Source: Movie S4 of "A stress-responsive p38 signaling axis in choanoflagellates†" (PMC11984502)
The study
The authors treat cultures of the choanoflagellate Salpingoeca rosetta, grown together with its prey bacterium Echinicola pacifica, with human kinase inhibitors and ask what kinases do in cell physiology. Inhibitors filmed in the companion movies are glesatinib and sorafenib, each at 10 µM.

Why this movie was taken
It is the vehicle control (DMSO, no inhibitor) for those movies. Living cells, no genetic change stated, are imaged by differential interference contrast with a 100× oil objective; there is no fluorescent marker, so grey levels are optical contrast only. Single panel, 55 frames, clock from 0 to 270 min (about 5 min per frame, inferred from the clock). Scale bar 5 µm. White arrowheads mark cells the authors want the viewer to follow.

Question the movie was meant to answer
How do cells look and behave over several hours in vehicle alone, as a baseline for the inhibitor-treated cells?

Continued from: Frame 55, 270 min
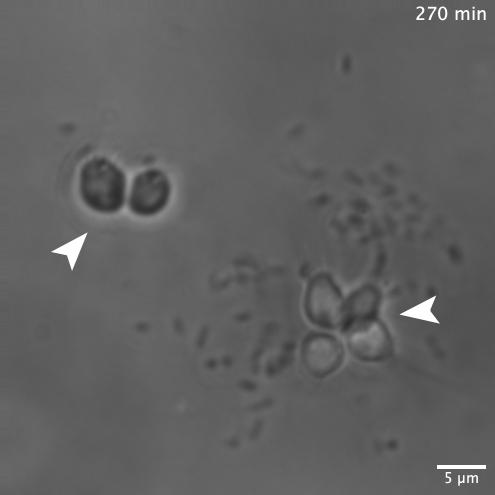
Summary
*Salpingoeca rosetta* feeds on bacteria by using a flagellum to pump water past a microvillar collar. Well-fed cells grow and then split lengthwise. In DMSO, the four starting cells, about 5–6 µm across, show no clear change in width before the first division. Prey-like rods gather ahead of the lower pair's tapered ends, and a new group appears within minutes after one cell swings round at 80–90 min, as a self-made current would produce; attached cells of this species are known to deposit bacteria on the surface around them (PMC4012994). The marked lower cell furrows at 150 min and is two cells by 155. The marked upper cell follows at 160–165 and the swung cell, which carries no arrowhead of its own, at 185–190. Each cleavage takes about 10 min or less. The first daughters are tapered within about 20 min, and one bears a probable flagellum from about 225, roughly 19 µm long at 235. The lower four cells rock back and forth as one linked group from 205 to 240, then almost stop from 245. The undivided upper cell leaves at 235–240, while the upper sisters stay paired.

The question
The movie answers the question clearly for appearance and division, but partly for behaviour. In vehicle alone, cells keep smooth, intact outlines, and three of four divide into similar-sized daughters that remain intact (150–155, 160–165 and 185–190 min). Sisters stay close, and the first daughters regain tapered shapes with collar-like projections (175–235). None visibly bursts, and the cell missing at 240 leaves no debris; in the companion glesatinib movie, lysed cells leave granular remnants in place. Feeding is only inferred, because no engulfment is seen, and flagella are resolved in only some frames (100–115, 145 and 225–235 min). Four cells in one field cannot give a division rate, and without an untreated culture the movie cannot show whether DMSO itself has effects.

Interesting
First, two neighbouring cells contribute daughters to one linked, outward-facing group (200–270 min). Colonies of this species form by incomplete division that leaves bridges between cells (PMC4054682), and strains grown with *Echinicola* normally make single cells or flexible chains, with rosettes needing *Algoriphagus* cues (PMC4381721). The group may therefore be a short folded chain if the original pair were sisters, or separate lineages that adhered. I am confident of the linked movement but not the cause. Mixed fluorescent strains, matrix staining and electron microscopy for bridges would test this.

Second, three divisions fall within 40 min after 145 min without any. Shared ancestry or plating could align cell cycles, but with four cells chance is possible. Lineage tracking of many cells, with and without synchronisation, would tell.

Third, the linked group turns about 45°, turns back about 40°, turns forward again and then nearly stops with its tapered ends outward. The reversals suggest fluctuating thrust or recoil of a tether; balanced thrust or firmer anchoring could explain the stop, and I am unsure which. High-speed imaging with tracer beads would map each flagellum's flow, and gentle flow or laser ablation of one flagellum would separate thrust from anchoring.

